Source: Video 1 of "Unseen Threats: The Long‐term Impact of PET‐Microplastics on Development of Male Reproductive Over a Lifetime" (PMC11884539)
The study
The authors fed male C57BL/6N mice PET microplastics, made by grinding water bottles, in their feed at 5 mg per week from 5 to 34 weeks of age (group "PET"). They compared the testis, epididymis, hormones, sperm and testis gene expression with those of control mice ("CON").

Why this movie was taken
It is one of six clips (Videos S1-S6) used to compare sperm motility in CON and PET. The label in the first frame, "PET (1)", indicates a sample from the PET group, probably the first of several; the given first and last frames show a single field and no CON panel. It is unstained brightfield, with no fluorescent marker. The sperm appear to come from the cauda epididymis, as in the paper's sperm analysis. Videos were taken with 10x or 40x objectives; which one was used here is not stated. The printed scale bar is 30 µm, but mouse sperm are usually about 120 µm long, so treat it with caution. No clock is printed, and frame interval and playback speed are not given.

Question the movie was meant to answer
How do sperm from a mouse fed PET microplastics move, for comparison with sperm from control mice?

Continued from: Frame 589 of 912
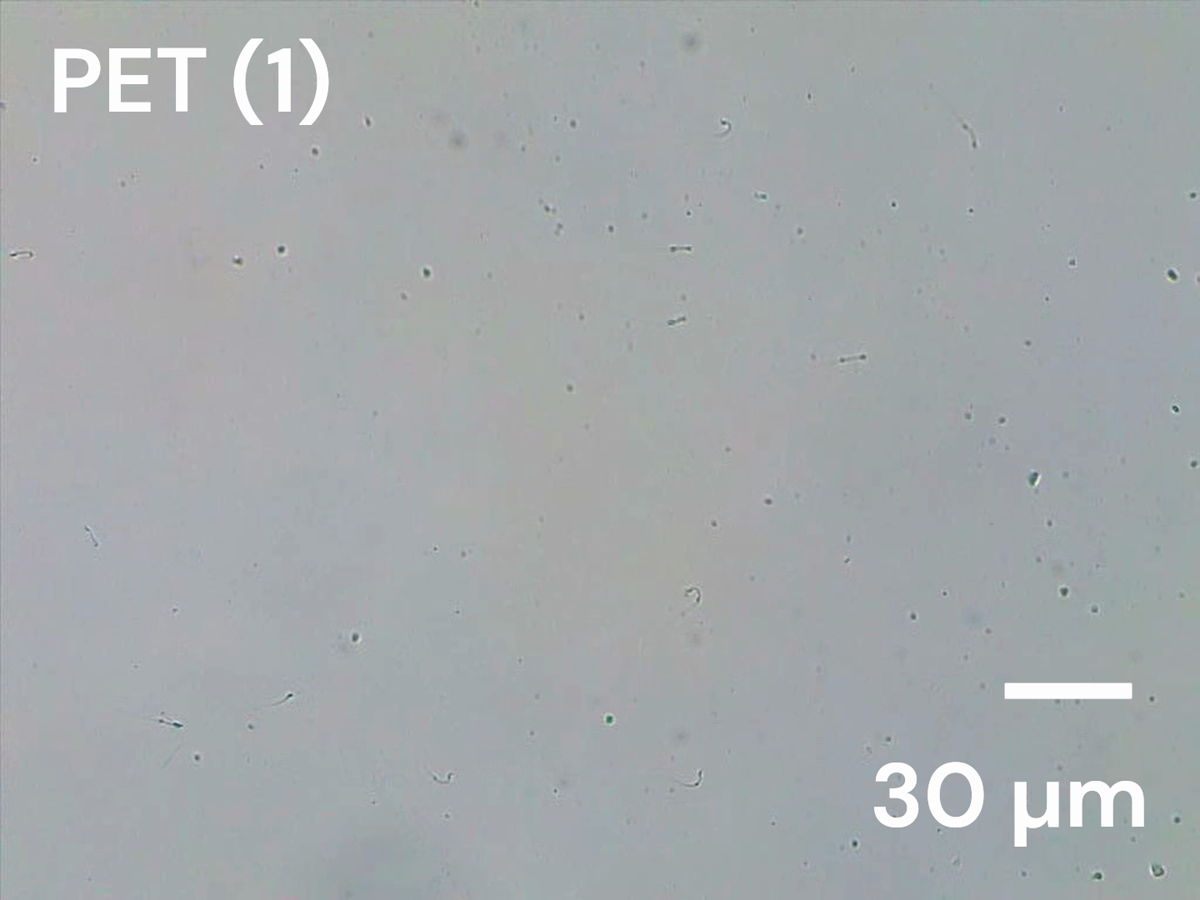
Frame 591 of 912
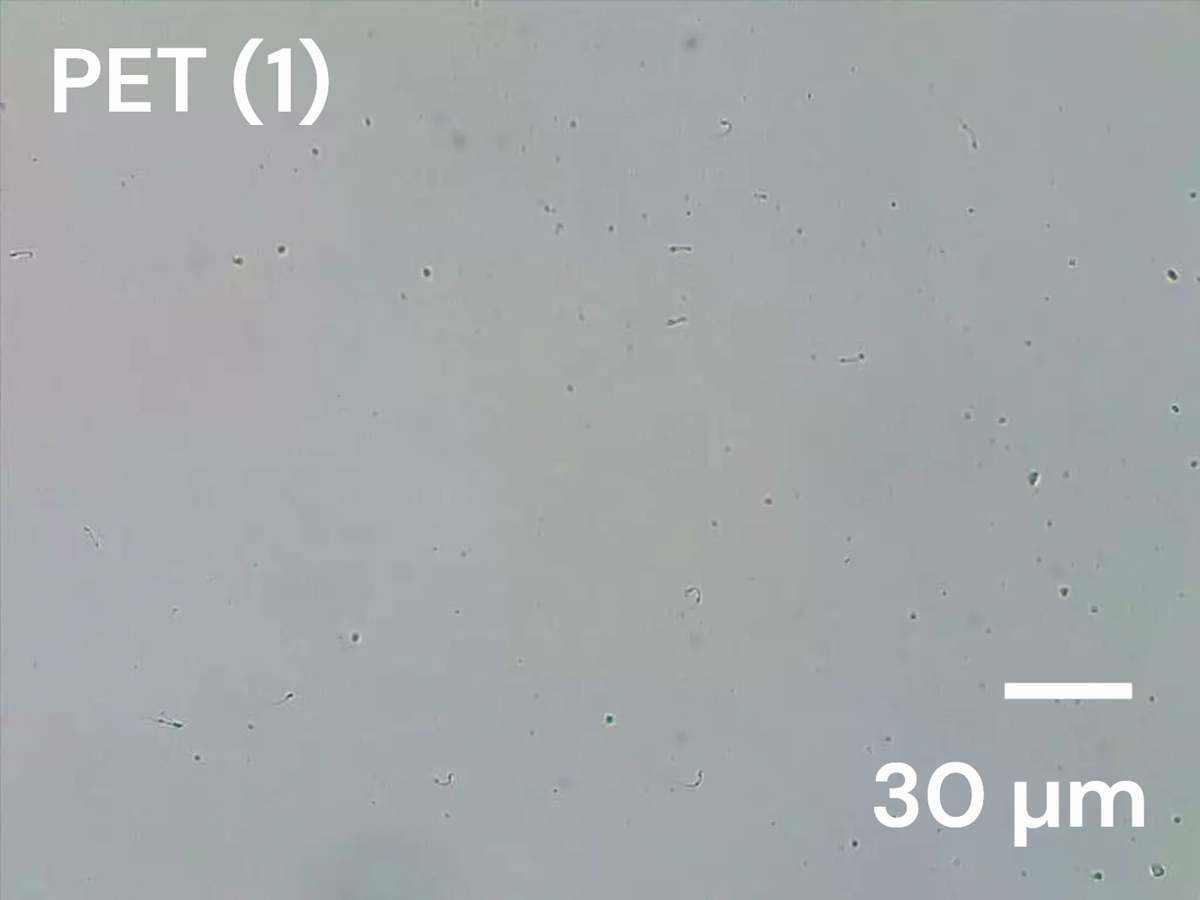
No sperm swims, and the interval is too short to show a clear new beat. The low hooked cell may tighten its U slightly, a change small enough to be image flicker. The sperm near the top keeps its hook, and the sperm right of centre keeps its near-straight tilt. Since these cells made large bends over longer stretches, this stillness probably samples only a small part of their beat and does not mean that dynein has stopped.

Thin distal tails fade together on beating and immobile sperm alike, so compression is hiding them rather than the flagella retracting or breaking. On the sperm right of centre, the two dark bodies remain while the tail beyond becomes harder to see. The droplet reading therefore still fits, although these frames cannot confirm it. The left-hand sperm, rods, edge hook and looped sperm hold their positions.

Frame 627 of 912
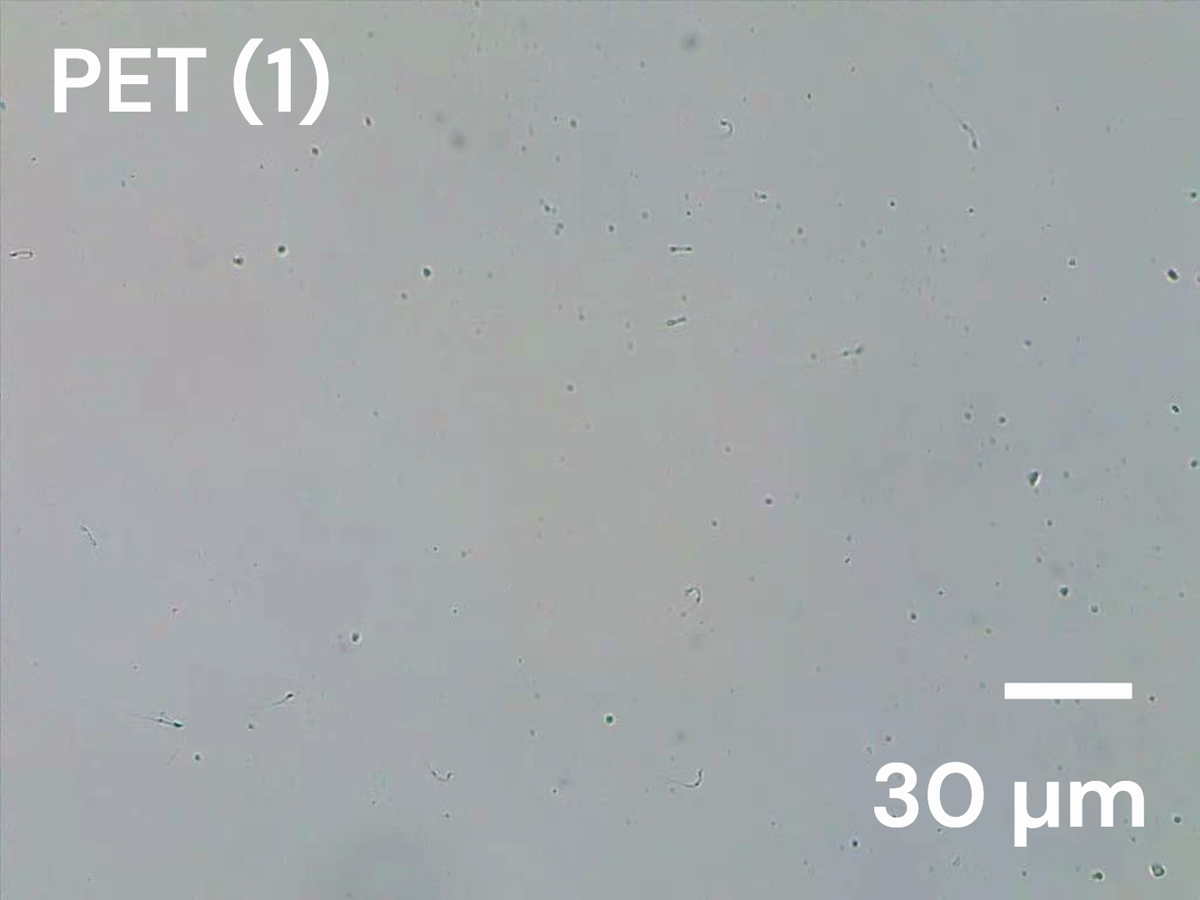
The sperm right of centre makes a clear bend and recovers, with little travel. From a near-straight posture it curls into a hook, swings to a steep streak, then flattens back to almost its original tilt, with a faint tail trailing again. Dynein is therefore still working, and the earlier brief stillness was only a short sample of the beat. The strongest curvature lies between its two dark bodies; if the second is a droplet at the end of the midpiece, the midpiece itself is bending sharply. The cell shifts only a small fraction of a rod length, but such a small gain in one recovery fits its slow creep so far and need not mean that part of it is anchored.

The low hooked cell goes once around its own cycle: its U fades to a spot as the flagellum leaves focus, reappears as an arch flipped to the other side, and returns to a U with a longer visible tail. Its head end holds its place, so this cell does look tethered. The sperm near the top stays hooked whenever seen. The rods, edge hook, looped sperm and L-shaped sperm keep their postures. The left-hand sperm shifts only slightly, compatible with continuing drift.

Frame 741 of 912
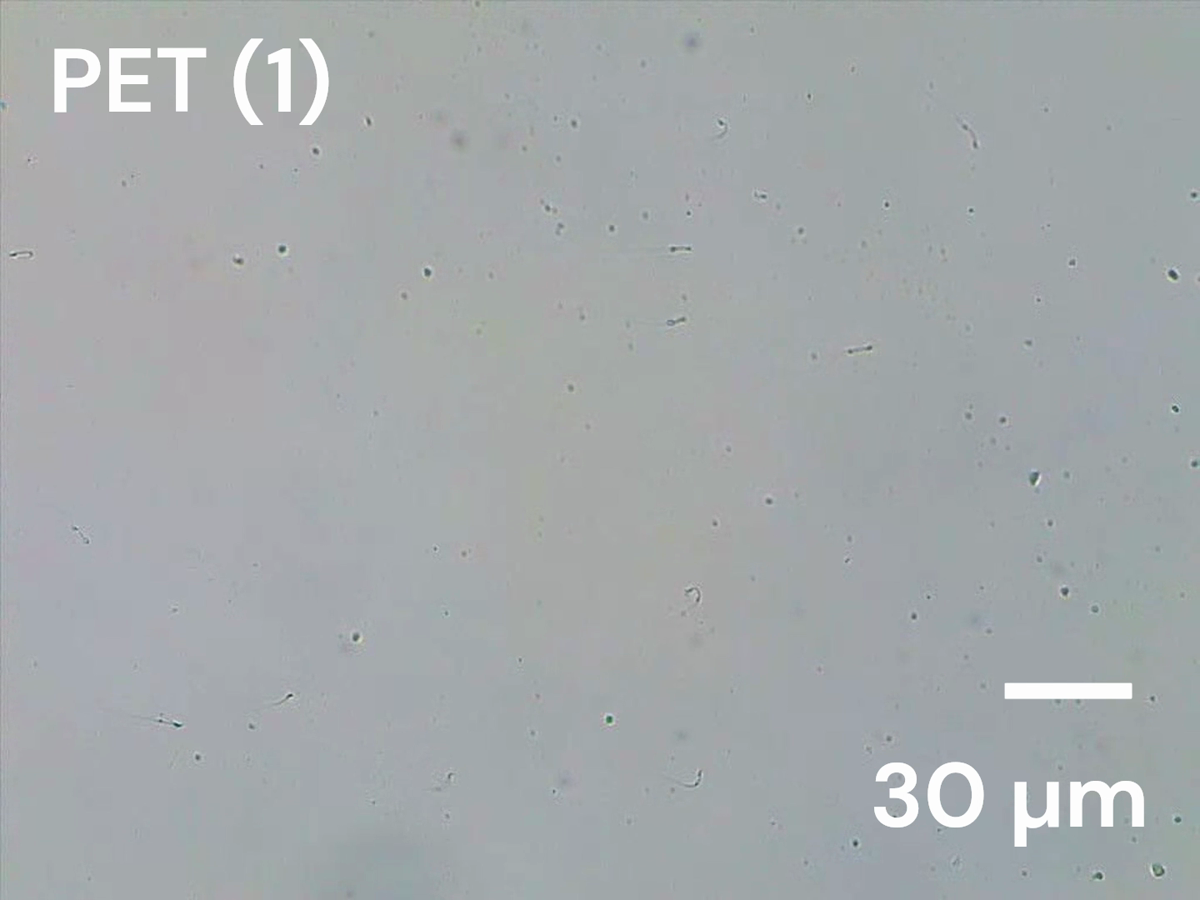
The sperm right of centre now clearly bends both ways while creeping forward. It flattens from its tilted rod, humps into an arch, flexes the opposite way into a shallow cup, swings to a steep streak, arches again and ends as a nearly straight rod with a dark body at each end. If the cell has not simply rolled over, dynein on opposing sides of the axoneme is taking turns. That weakens the idea that a strictly one-sided beat holds it back. A fixed anchor is unlikely too, because the cell now lies about two rod lengths beyond its starting place while nearby debris has moved far less, and its tail trails behind. A full cycle takes roughly 50-60 frames, so each beat yields only a small step.

The low hooked cell passes through its U, a spot and a flipped arch more than once and ends as a short, tilted hook, and the sperm near the top ends hooked with a longer visible tail, so both still have ATP for bending. The left-hand sperm slips sideways by about as much as some loose particles, again as expected of drift. The rods, edge hook, looped and L-shaped sperm keep their postures.

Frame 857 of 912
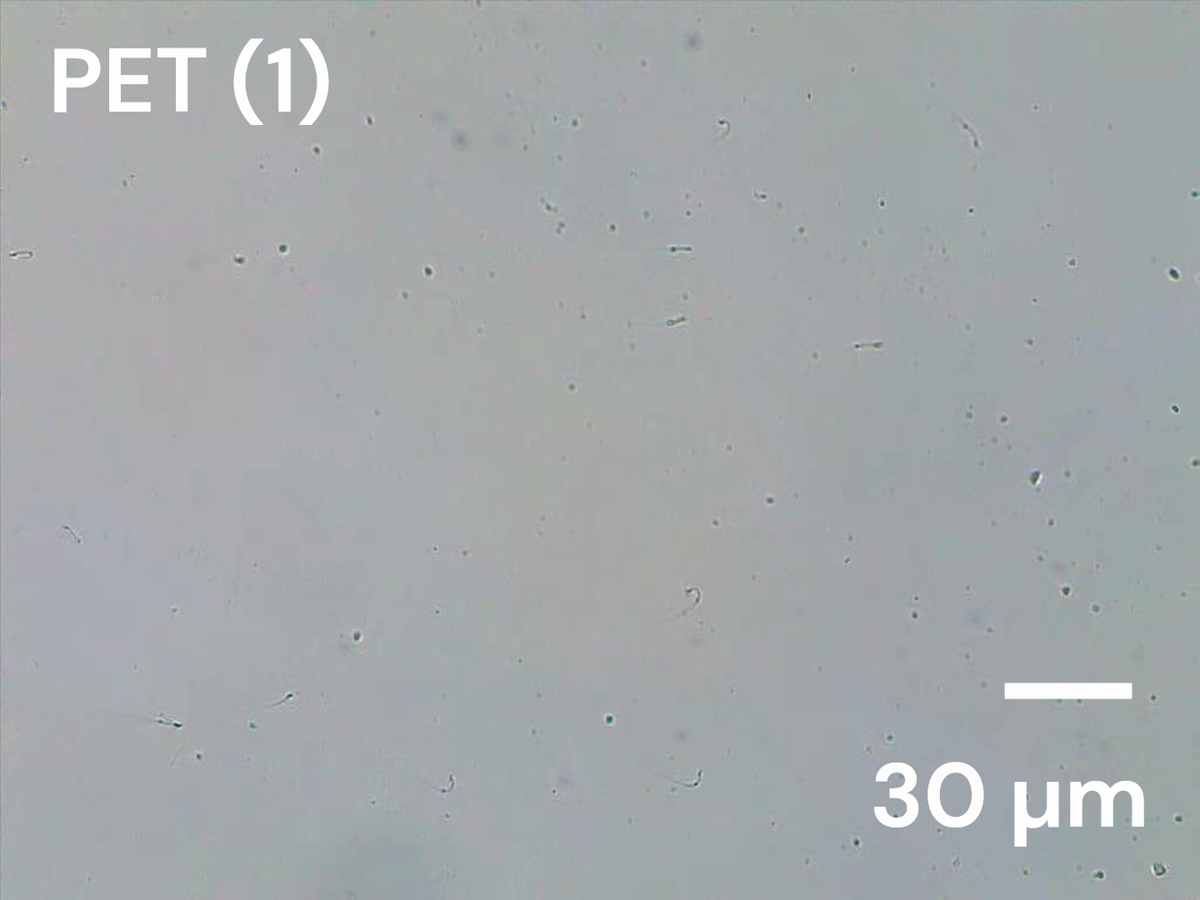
The sperm near the top now gives the best view of a tethered beat. It stays hooked through most of the interval, then opens into a shallow arc with its tail swung to the other side, and curls back into a hook. The end that is probably the head hardly moves, so dynein is swinging the flagellum around an anchored point; neither its hook nor its orientation is fixed.

The sperm right of centre again goes from tilted rod to steep streak, hook, straight rod, oppositely opening cup and flat rod. It creeps about a third of a rod length in the direction its head leads, so repeated two-way bending yields travel, but little of it. The low hooked cell runs its cycle, then holds its U for some 60 frames before fading to a streak, flipping into an arch and reopening as a J with a trailing tail. Its axoneme remains active, but its beat is not perfectly regular.

The left-hand sperm keeps slipping with some loose particles, as passive drift predicts. The rods, edge hook, looped and L-shaped sperm hold their postures.

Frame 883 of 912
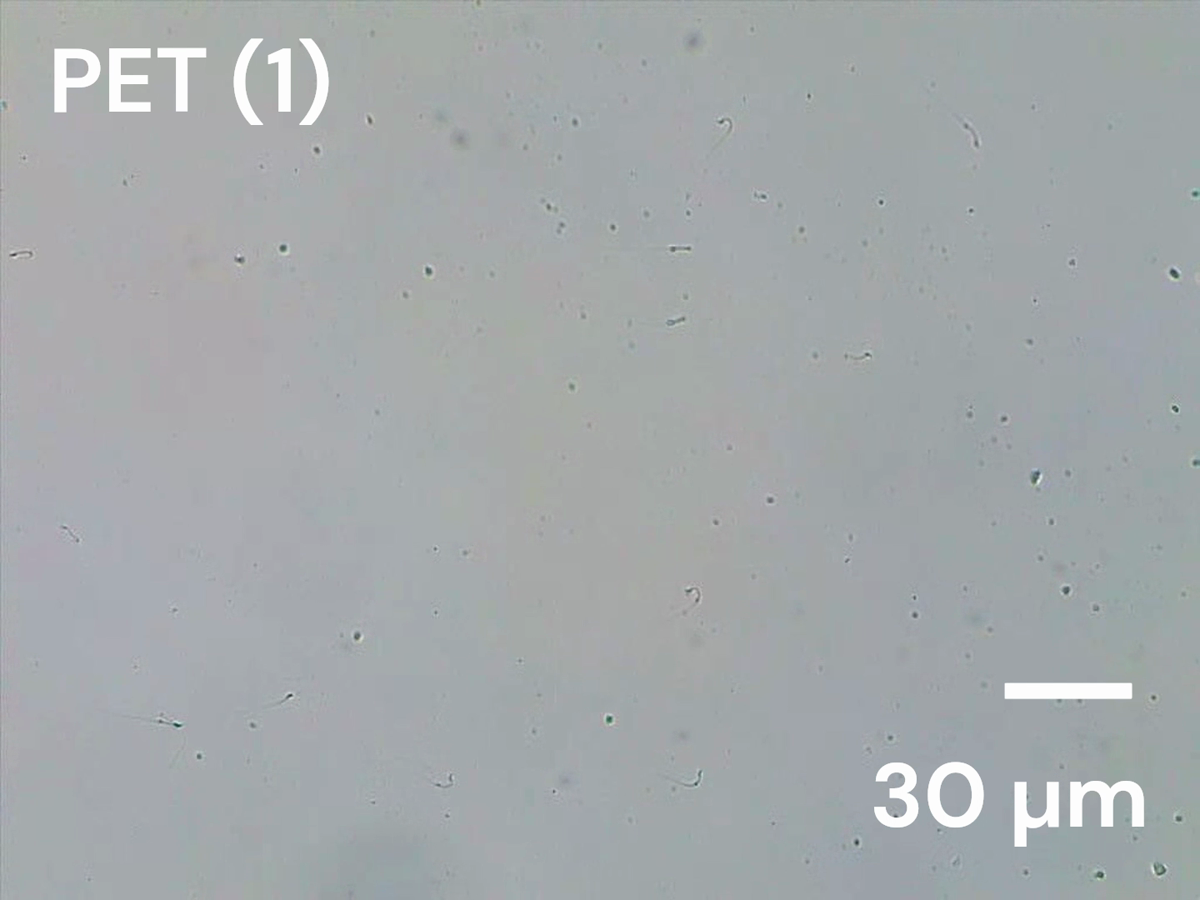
The sperm near the top now exposes more of its flagellum, which helps identify the parts of these cells. Its hook persists at nearly the same spot while a thin, nearly straight tail comes into view, about as long as the hook before it fades from sight. Hook and rods are of roughly similar length, so both are probably head plus midpiece, with a droplet at the far end in the rods, rather than folded cells. In other mice, head and midpiece together measure about 29 µm of a 124 µm sperm [PMC4277342], so most of the principal piece here is probably too faint to see. On that basis the bar, about four rod lengths long, spans closer to 120 µm than 30 µm, and its label is probably wrong.

The sperm right of centre tilts, shortens steeply, bends down and reopens as a shallow cup, shifting less than half a rod length. The low hooked cell fades to a spot, flips into an arch, fades again and returns as a shallow arc with a trailing tail. Dynein still bends both cells. The rods, edge hook, looped and L-shaped sperm keep their postures.

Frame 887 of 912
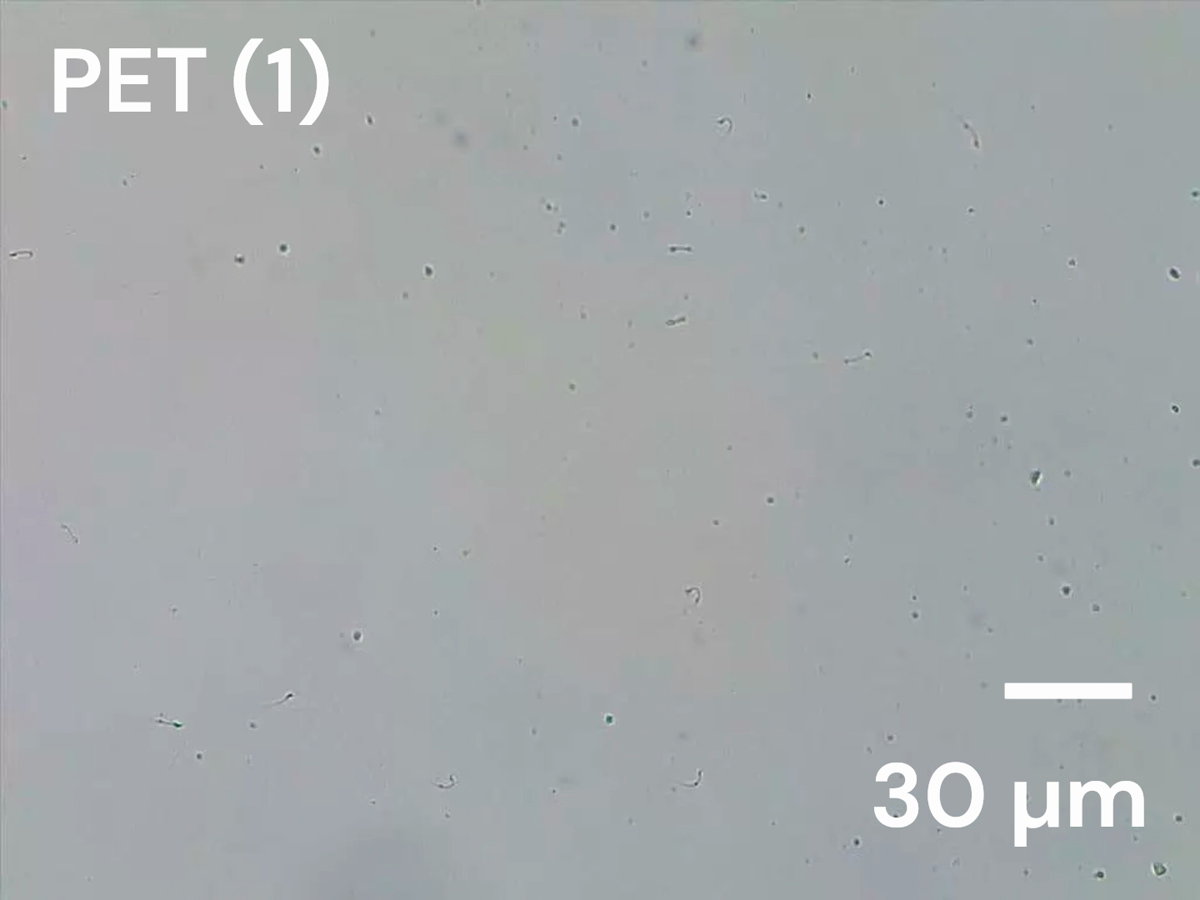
The sperm right of centre makes the one clear movement in these four frames: its midpiece region straightens from a shallow cup into a tilted rod with a dark body at each end. The upper end, which is the leading one, hardly moves while the lower end dips slightly, so the cell flexes and pivots. Dynein therefore still drives bending here; four frames are only a small part of its cycle, so a still end over this span is weak evidence for an anchor. Completing this straightening within four frames shows that the widely spaced views skip many intermediate postures, although the full bend and return remains much longer.

The sperm near the top keeps its hook and the low hooked cell its shallow arc. Their long tails fade together with those of immobile sperm, which again points to compression rather than retraction. The left-hand sperm, rods, edge hook, looped and L-shaped sperm do not visibly move.

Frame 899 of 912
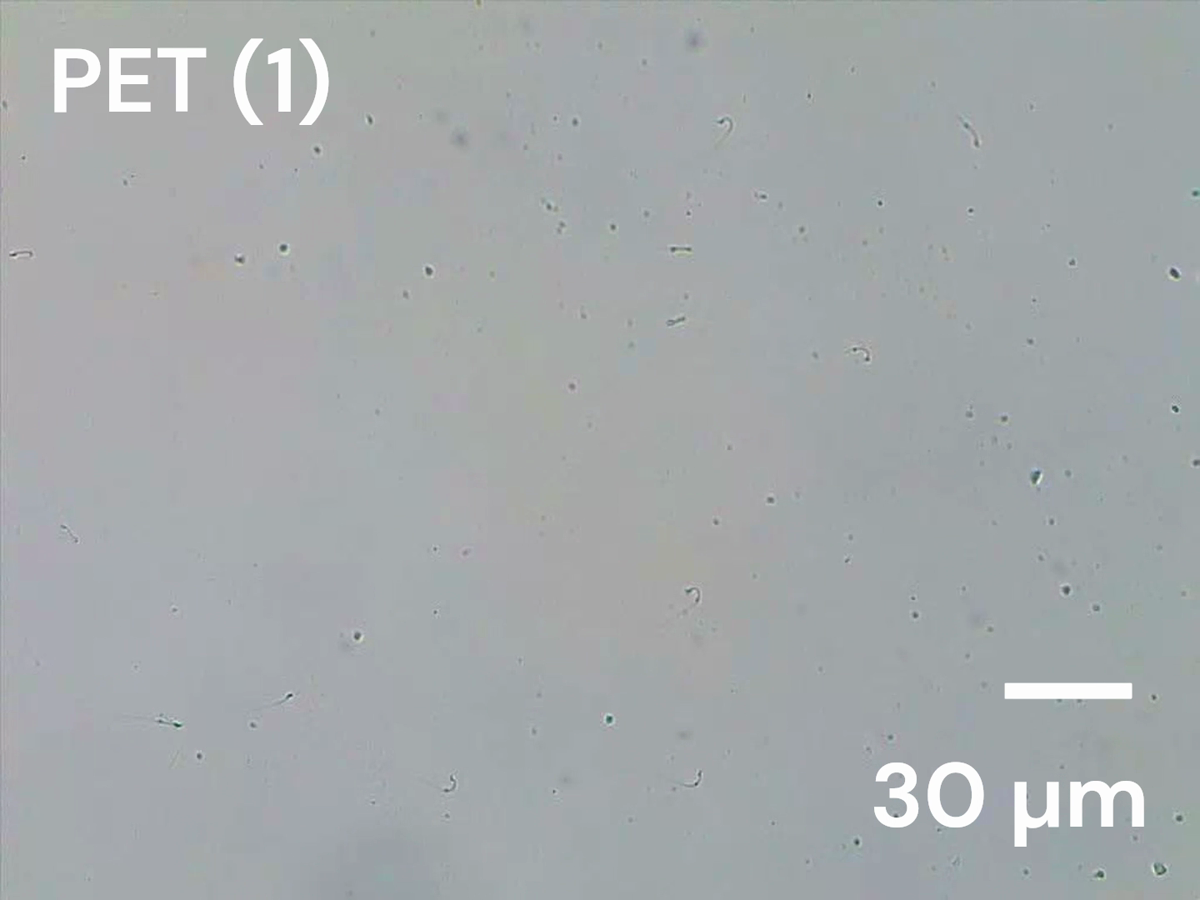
The sperm right of centre makes one strong, continuous bend. Its midpiece region goes from a tilted rod through an arch to a hook that keeps deepening across these twelve frames. A thin tail trails from the dark body at the far end of the arch, which marks that body as the rear of the midpiece and the other as the head. The rear body swings up and inward about twice as far as the head moves, so the midpiece folds toward a head that shifts only slightly; that may be a light hold on the glass or simply drag. This single bend already fills about a fifth of the usual cycle, which agrees with a slow beat. Dynein is still delivering strong bends, so poor travel in this cell does not look like exhausted ATP.

The low hooked cell tightens from a shallow arc into a steeper J, with a thin tail trailing from it, so it too remains active. The sperm near the top keeps its hook; its tail reappears together with those of immobile cells, so this is not a beat. The left-hand sperm, rods, edge hook, looped and L-shaped sperm do not visibly move.

